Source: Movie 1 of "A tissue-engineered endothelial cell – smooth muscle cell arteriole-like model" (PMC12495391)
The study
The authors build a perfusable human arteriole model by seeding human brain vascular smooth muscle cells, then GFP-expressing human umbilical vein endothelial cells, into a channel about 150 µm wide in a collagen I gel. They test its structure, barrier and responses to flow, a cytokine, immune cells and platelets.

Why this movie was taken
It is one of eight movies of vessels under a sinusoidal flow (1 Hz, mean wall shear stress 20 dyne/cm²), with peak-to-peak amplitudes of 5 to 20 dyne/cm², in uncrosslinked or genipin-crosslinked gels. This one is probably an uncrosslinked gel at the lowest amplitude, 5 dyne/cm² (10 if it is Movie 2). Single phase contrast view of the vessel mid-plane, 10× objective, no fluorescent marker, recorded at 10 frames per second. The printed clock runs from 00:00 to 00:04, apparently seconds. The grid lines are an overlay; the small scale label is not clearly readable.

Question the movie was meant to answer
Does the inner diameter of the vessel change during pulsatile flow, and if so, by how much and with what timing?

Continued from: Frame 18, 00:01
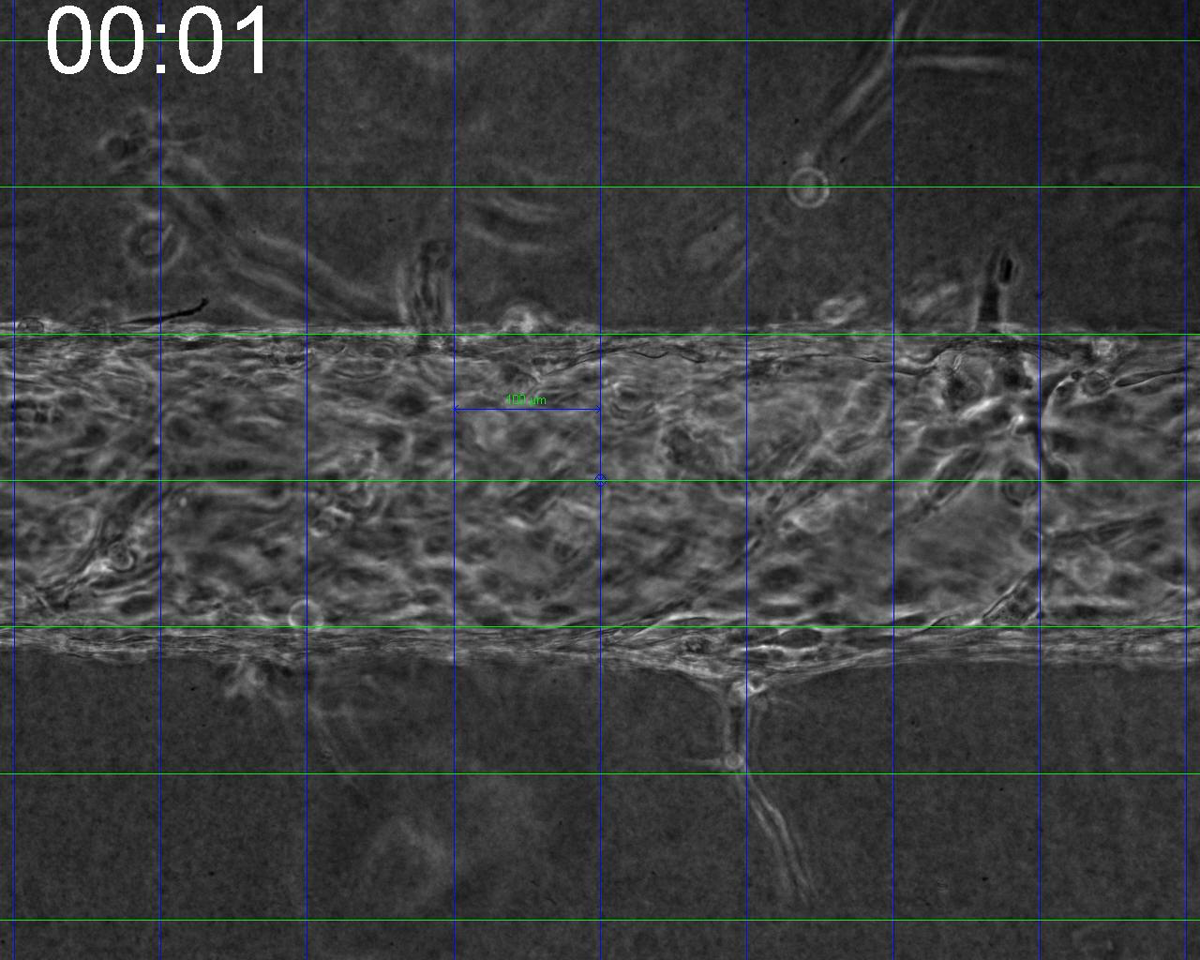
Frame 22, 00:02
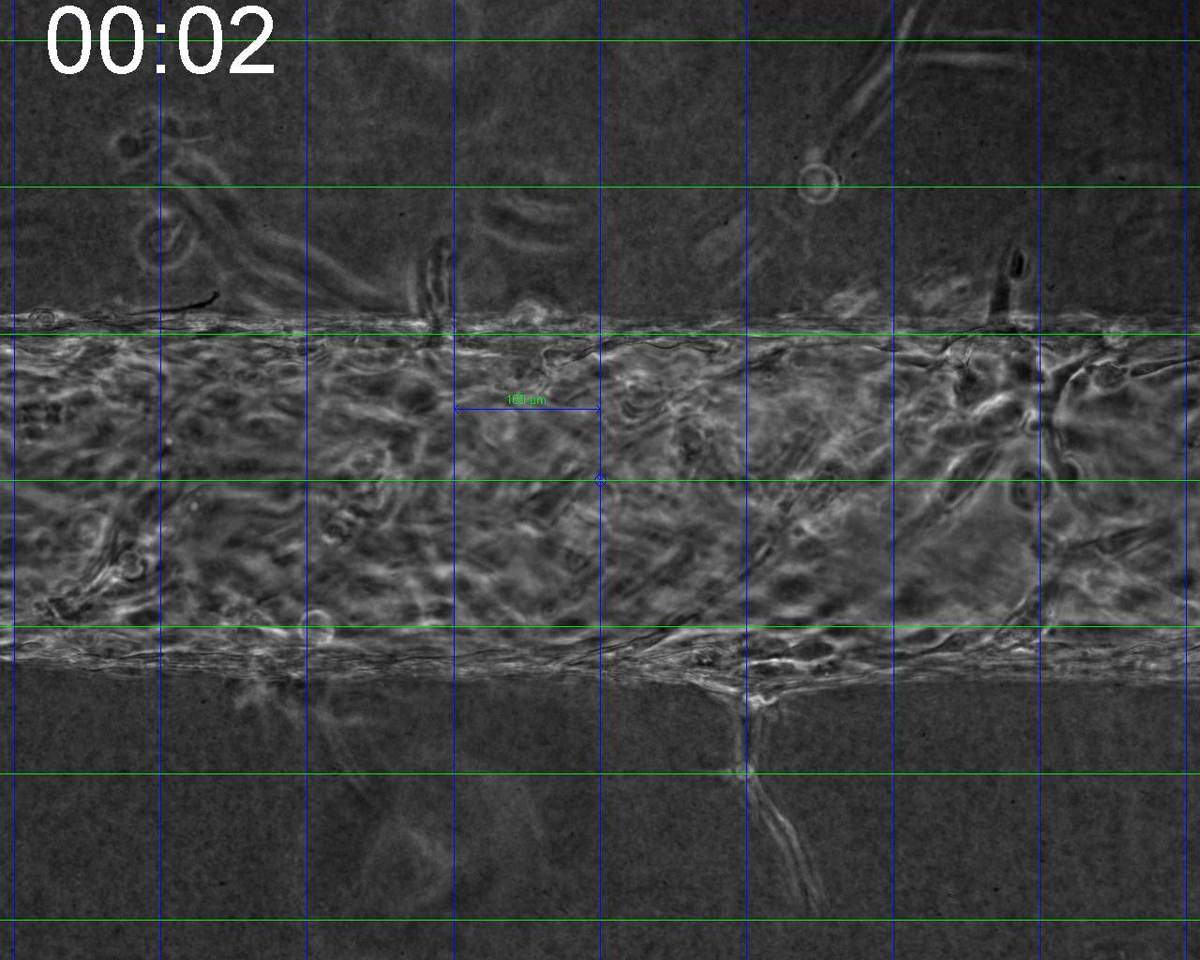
The vessel passes its second trough and stretches into a third pulse, so both turning points have now repeated. The walls come in slightly and hold nearly still for about 0.1 s, then part, presumably as pressure rises again. The outer width gains roughly 18 µm (7–8%) from the trough on the assumed scale, again more through the lower wall. The troughs are about a second apart, matching the drive, with no obvious drift in width that would suggest changing muscle tone.

The widening is concentrated in the last 0.2 s, about 8 µm and then about 10 µm. A pure 1 Hz sinusoid of this size would manage at most about 7.5 µm in 0.1 s, and recoil was slower. A steeper pressure upstroke or delayed viscoelastic release by the collagen could explain this; uneven frame timing could also contribute.

The tented process, wall cells and round body advance together along the axis from the trough, the wall cells by about 9 µm, still attached.

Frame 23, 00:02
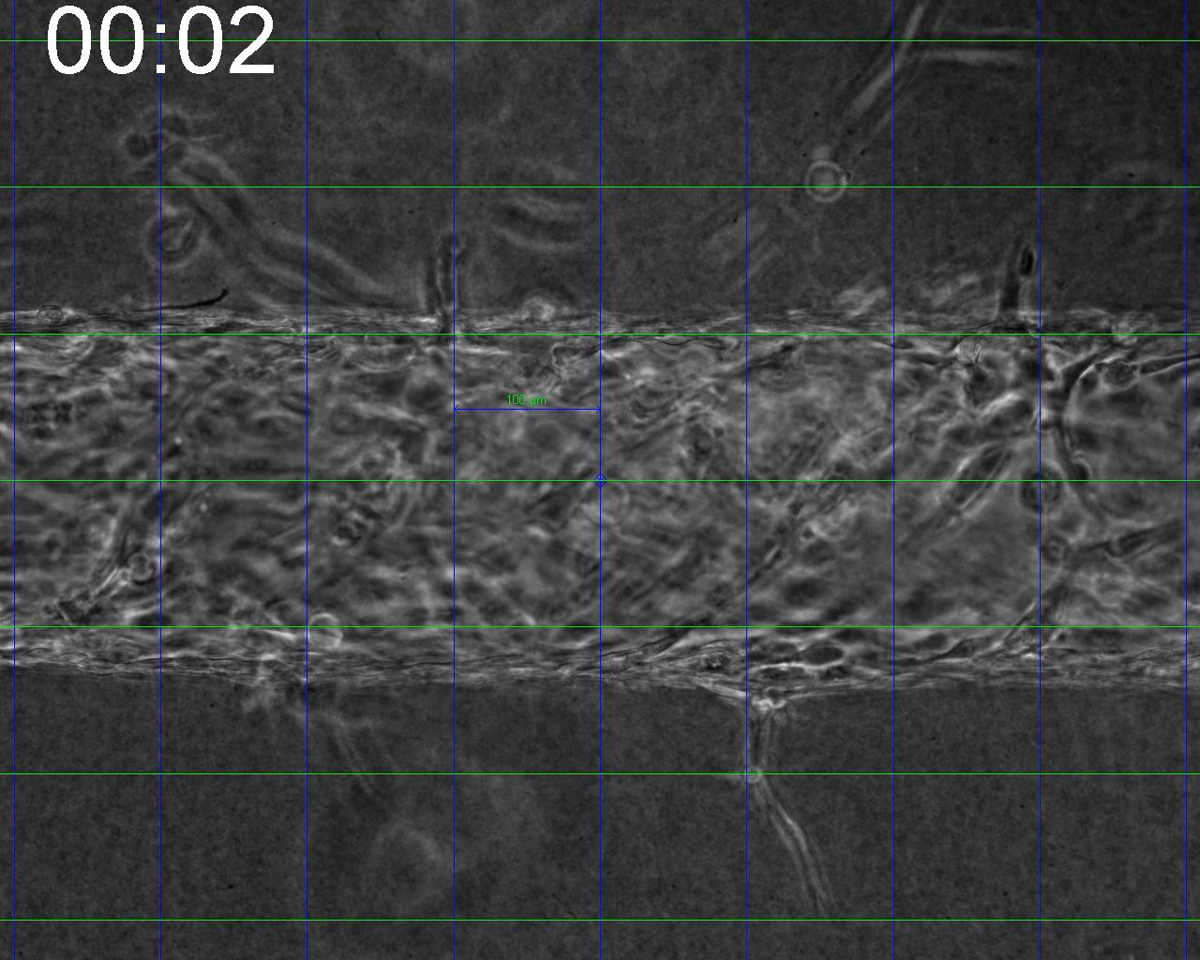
The vessel is still filling on its third pulse and is probably close to peak distension, as pressure presumably completes its rise. Both walls move outward, the lower more than the upper, adding roughly 6 µm (2–3%) to the outer width on the assumed scale. This is less than the preceding 0.1 s step, so distension is slowing, as it did at this stage of the second pulse. The third rise now totals about 24 µm, matching the second within reading error, so there is still no clear sign of changing muscle tone or of the collagen creeping wider.

The wall cells, tented process and round body all advance about 5–6 µm along the axis. The process's base and the node farther out in the gel shift by nearly the same amount, so the wall and nearby gel probably travel together axially, with little shear or slip between them. The cells remain attached, and recoil has not visibly begun.

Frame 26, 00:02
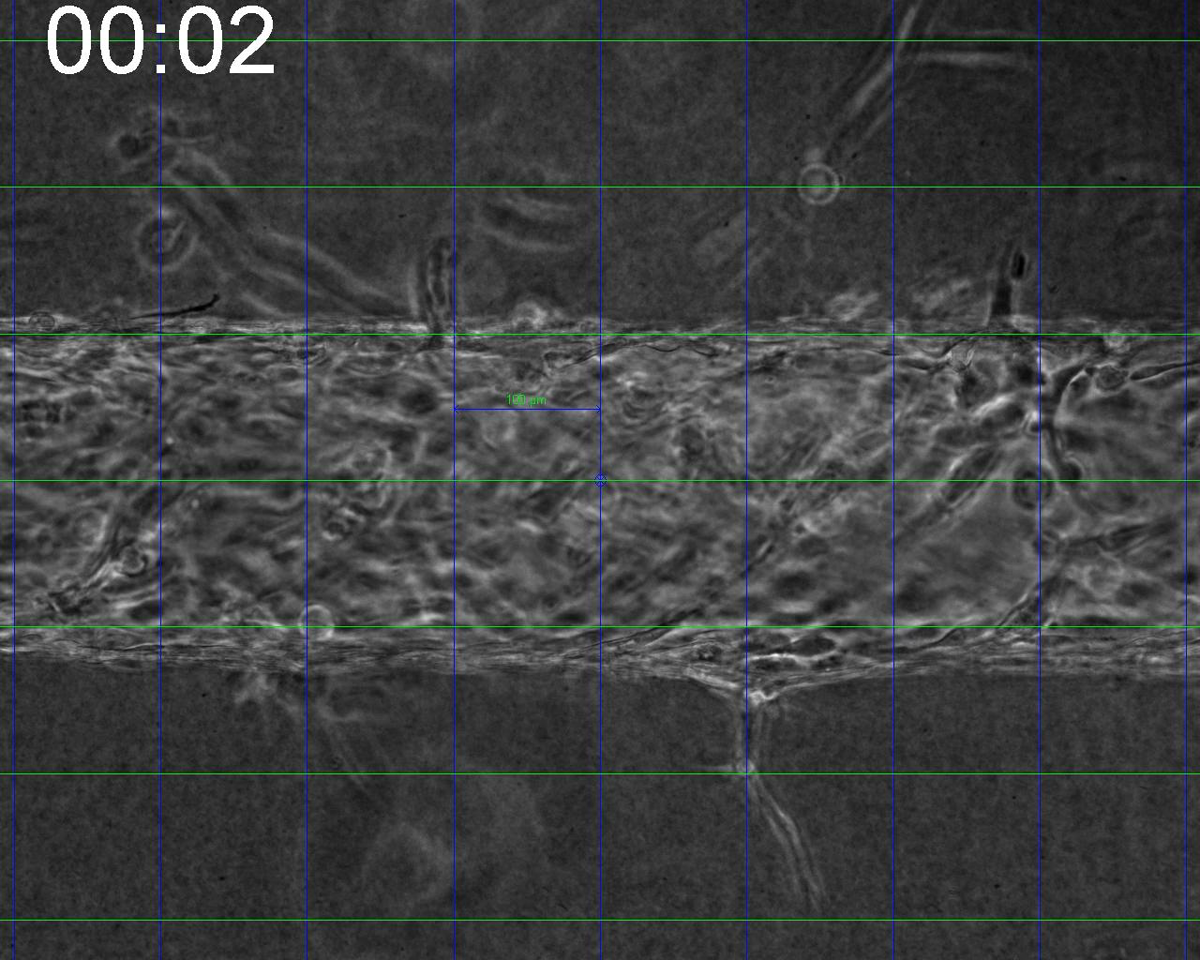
The vessel passes its third peak and begins to recoil, presumably as pressure turns over and the stretched wall and collagen give back stored elastic energy. Width holds almost steady for about 0.1 s, then both walls draw inward with gathering speed. On the assumed scale, the outer width falls by roughly 13 µm (about 5%). The wall cells, tented process and round body still advance about 1 µm while the width is already past its peak, then slide back, ending 5–6 µm behind. Size and order match the previous two recoils, with peaks about a second apart, so three pulses now show no clear drift from changing muscle tone or creep in the gel.

The round body, about 90 µm out in the gel, moves inward roughly half as far as its nearest wall. An incompressible elastic gel around a pressurised tube would behave much like this, although these shifts are only a few micrometres. The node on the lower process moves inward nearly as far as its base, perhaps because the process couples them or the construct shifts slightly sideways.

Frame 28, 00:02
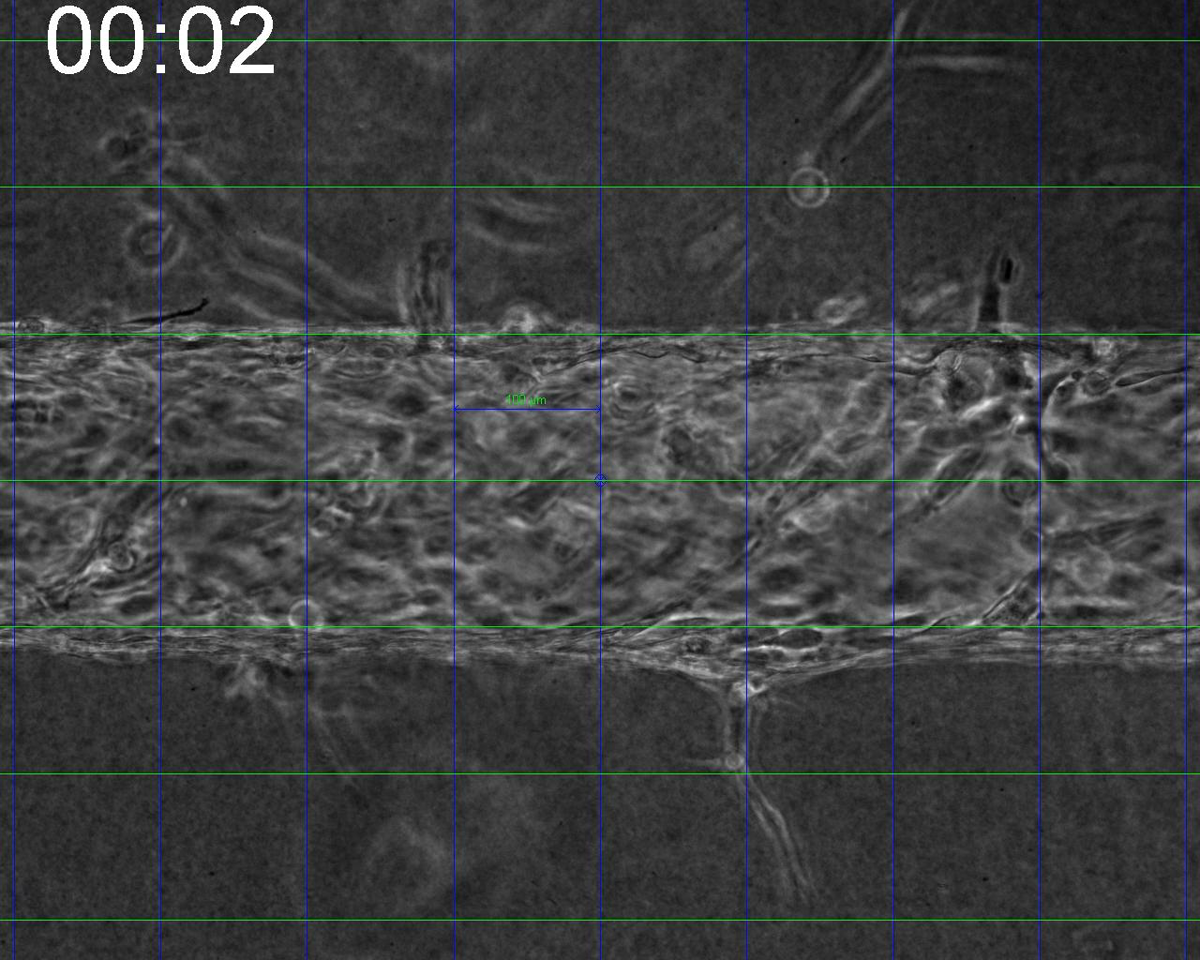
The vessel is well into its third recoil, with wall and collagen still giving back stored elastic energy as pressure presumably falls. The walls draw together by roughly 10 µm (about 4%) in 0.2 s on the assumed scale, the lower moving more than the upper. The third fall so far is therefore close to 23 µm, nearly all that the third rise gained, with no sign yet of the trough.

Wall cells, gel processes and the round body slide back about 7-8 µm along the axis. Shear at the stated amplitude should vary around its mean without reversing, so this is probably elastic return under a smaller load rather than cells dragged by backward flow. The round cell on the luminal side of the lower wall keeps pace with nearby wall cells. A free cell would be swept away almost at once at this shear, so it is probably adherent.

The lower process's node now seems to move inward less than its base, which fits radial strain fading into the gel on this side too.

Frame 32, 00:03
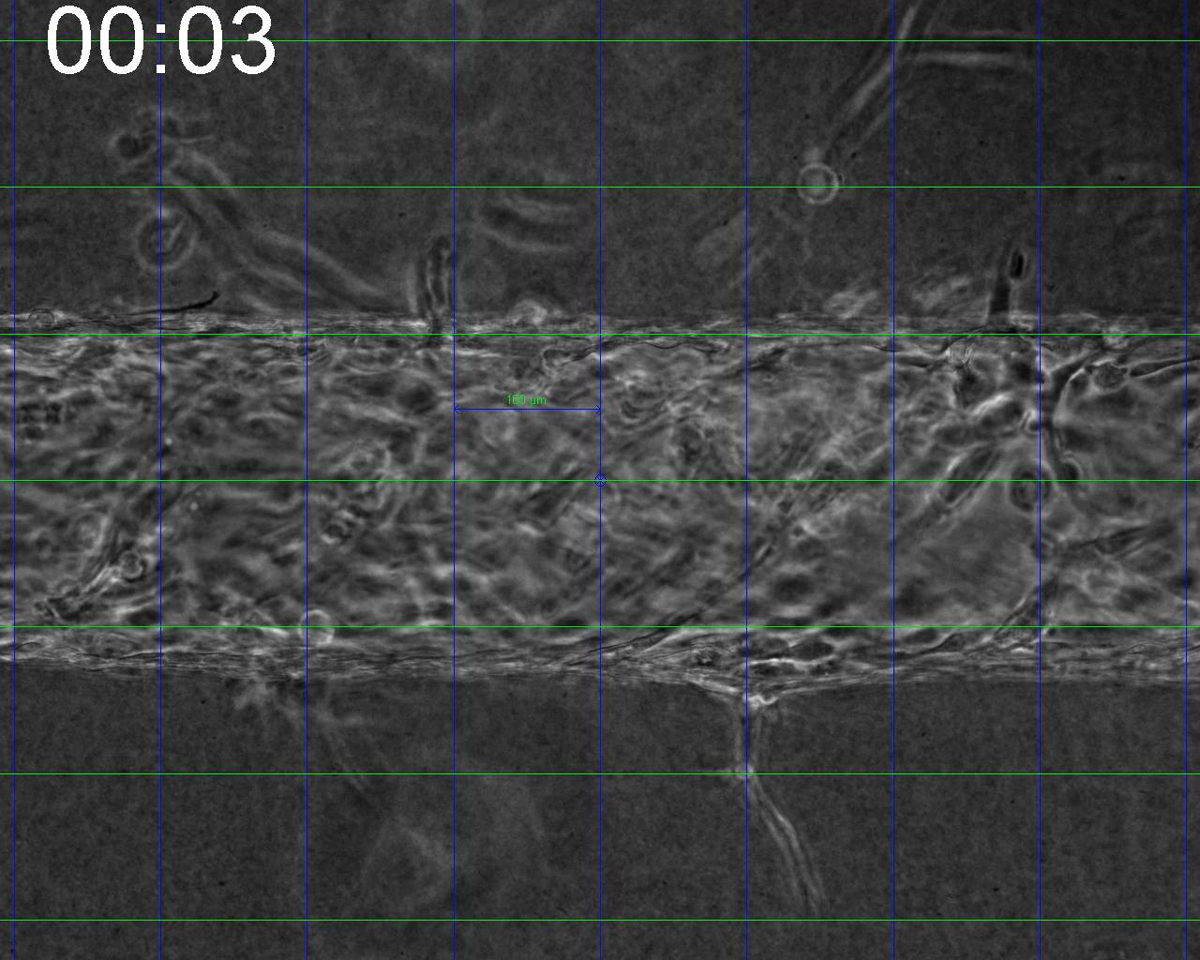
The vessel passes its third trough and distends into a fourth pulse, presumably as pressure turns upward. The walls hold nearly still for about 0.2 s, then separate fast, by about 8 µm and then 10 µm in the last two 0.1 s steps. Outer width gains roughly 17-18 µm (about 7%) on the assumed scale, while wall cells, gel processes and the round body advance, the wall cells by about 7 µm along the axis. The troughs remain about a second apart, with no clear drift suggesting changing muscle tone.

This fast rise has now followed three troughs, so random frame timing is a weak explanation. Each cycle also spans the ten frames expected of a 1 Hz pulse at this frame rate, which leaves little room for a regularly skipped frame. A steep pressure upstroke is more likely.

The tent on the lower wall looks shallower as the vessel fills, because the wall beside it moves outward about 15 µm and its base about 11 µm. The process, or the thicker cell cluster there, may stiffen that spot locally, while the rest of the wall stretches toward it.

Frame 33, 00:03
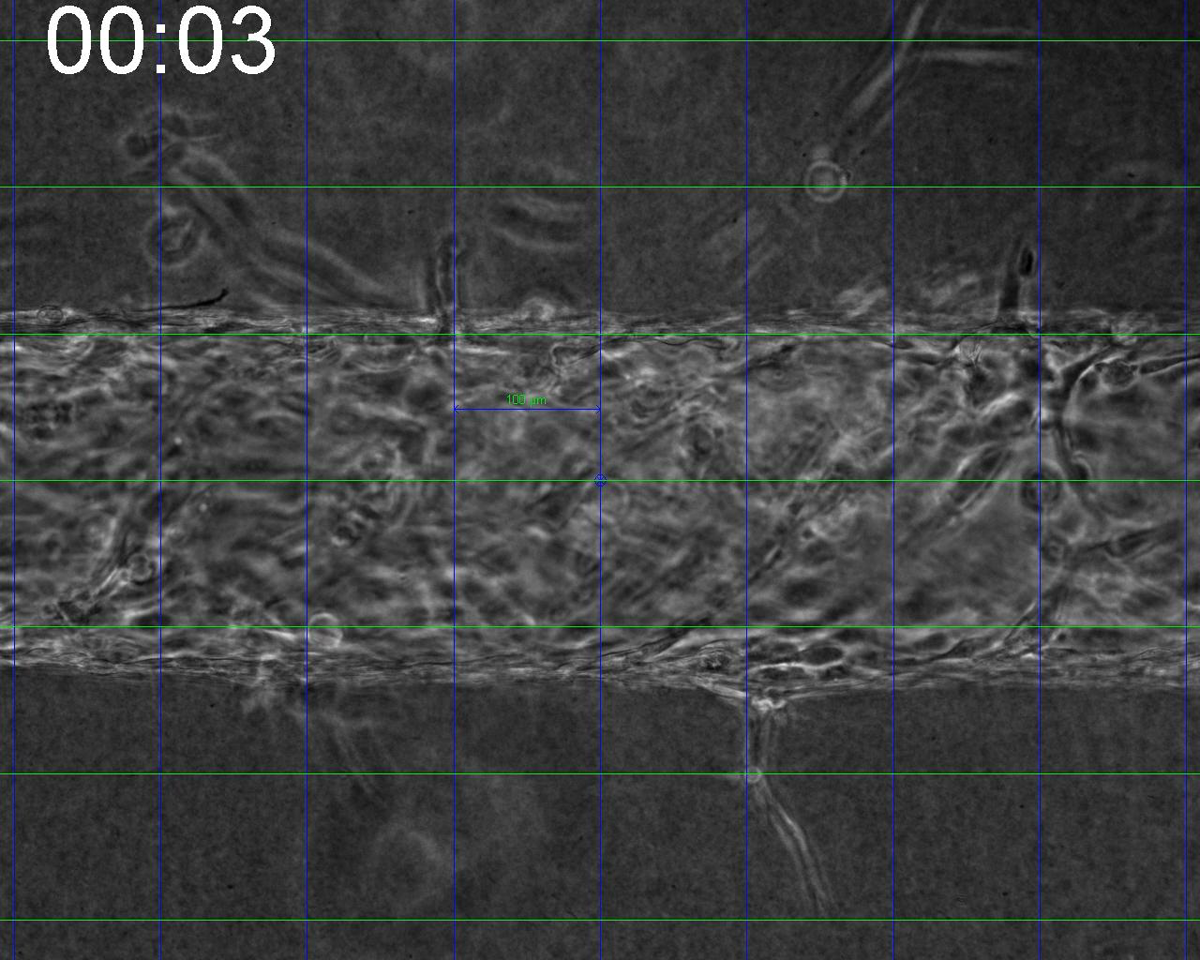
The vessel is still distending on its fourth pulse, but more gently than in the preceding steps, as expected if pressure is nearing its peak. Both walls move outward, adding roughly 6 µm (2–3%) to the outer width on the assumed scale. The fourth rise now totals about 24 µm, close to the earlier ones, so there is still no clear sign of changing muscle tone or gel creep. Recoil has not begun.

A rounded cell on the out-of-focus wall, near the vessel's midline, advances about 7 µm along the axis and moves less than 1 µm sideways, toward the lower wall, while the walls either side of it move apart. That is how a tube expanding around its centre should look. The lower wall still moves more than the upper, so a sideways shift of about 1 µm probably rides on the expansion.

Cells and gel processes at both ends of the view advance by similar amounts, about 6–7 µm. The vessel segment is therefore mostly carried along the axis, with little measurable lengthening, so its cells are probably strained mainly around the circumference. They remain attached.

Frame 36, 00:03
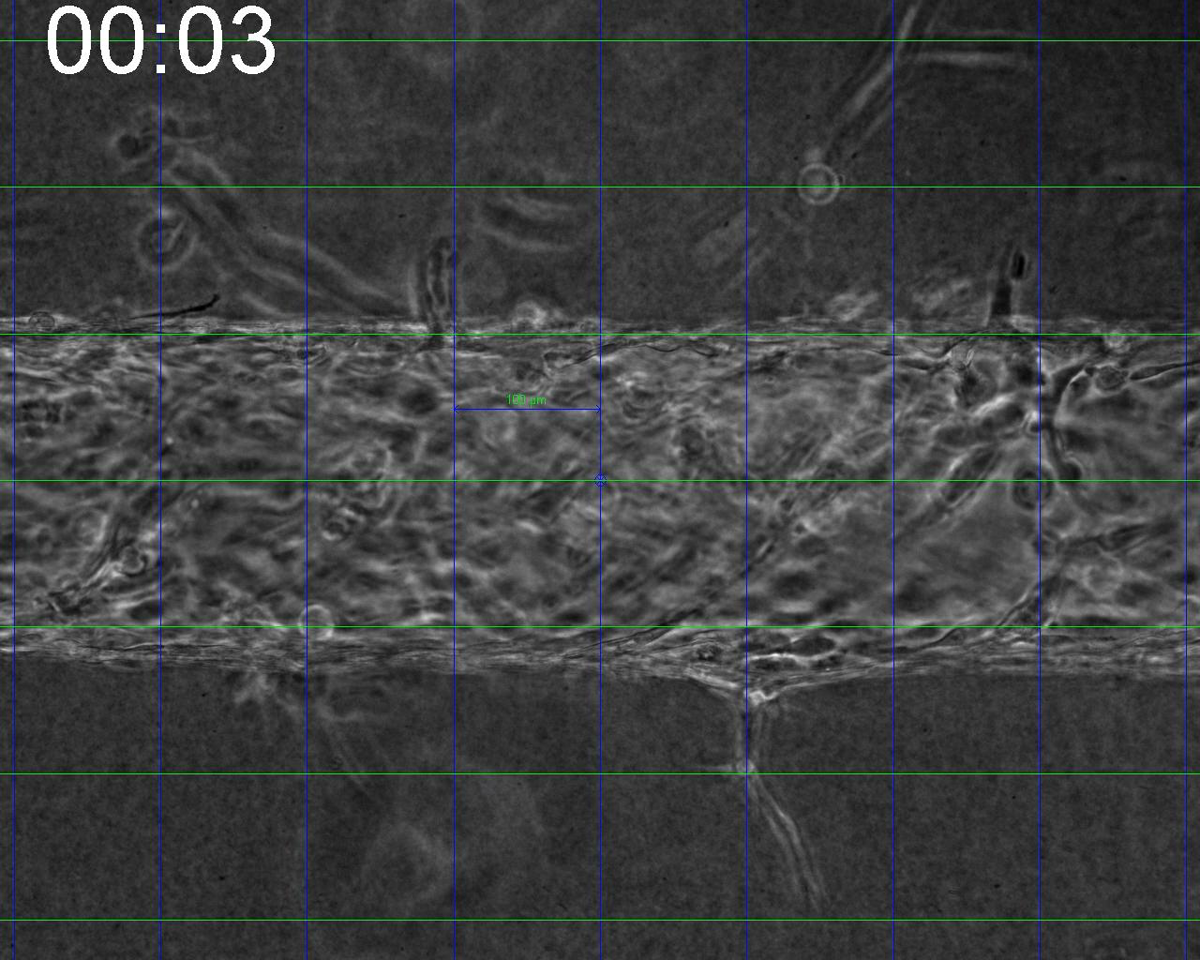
The vessel reaches its fourth peak and begins to recoil, presumably as pressure turns over and the stretched wall and collagen release elastic energy. The walls hold nearly still for about 0.1 s, then draw in with gathering speed. On the assumed scale, outer width falls by roughly 13 µm (5–6%). Wall cells, gel processes and the round body advance slightly more, then slide back, ending about 5-6 µm behind. Four peaks about a second apart, with similar recoils, still give no clear sign of changing muscle tone or gel creep.

The tent on the lower wall sharpens again, because the wall beside it moves inward more than the tent's base. This reverses its flattening during filling and supports the idea that the process or thicker cell cluster locally restrains the wall. A fixed outgrowth should behave this way without active pulling.

The rounded cell near the midline again moves almost purely along the axis, so the walls are mainly closing toward the vessel's centre.

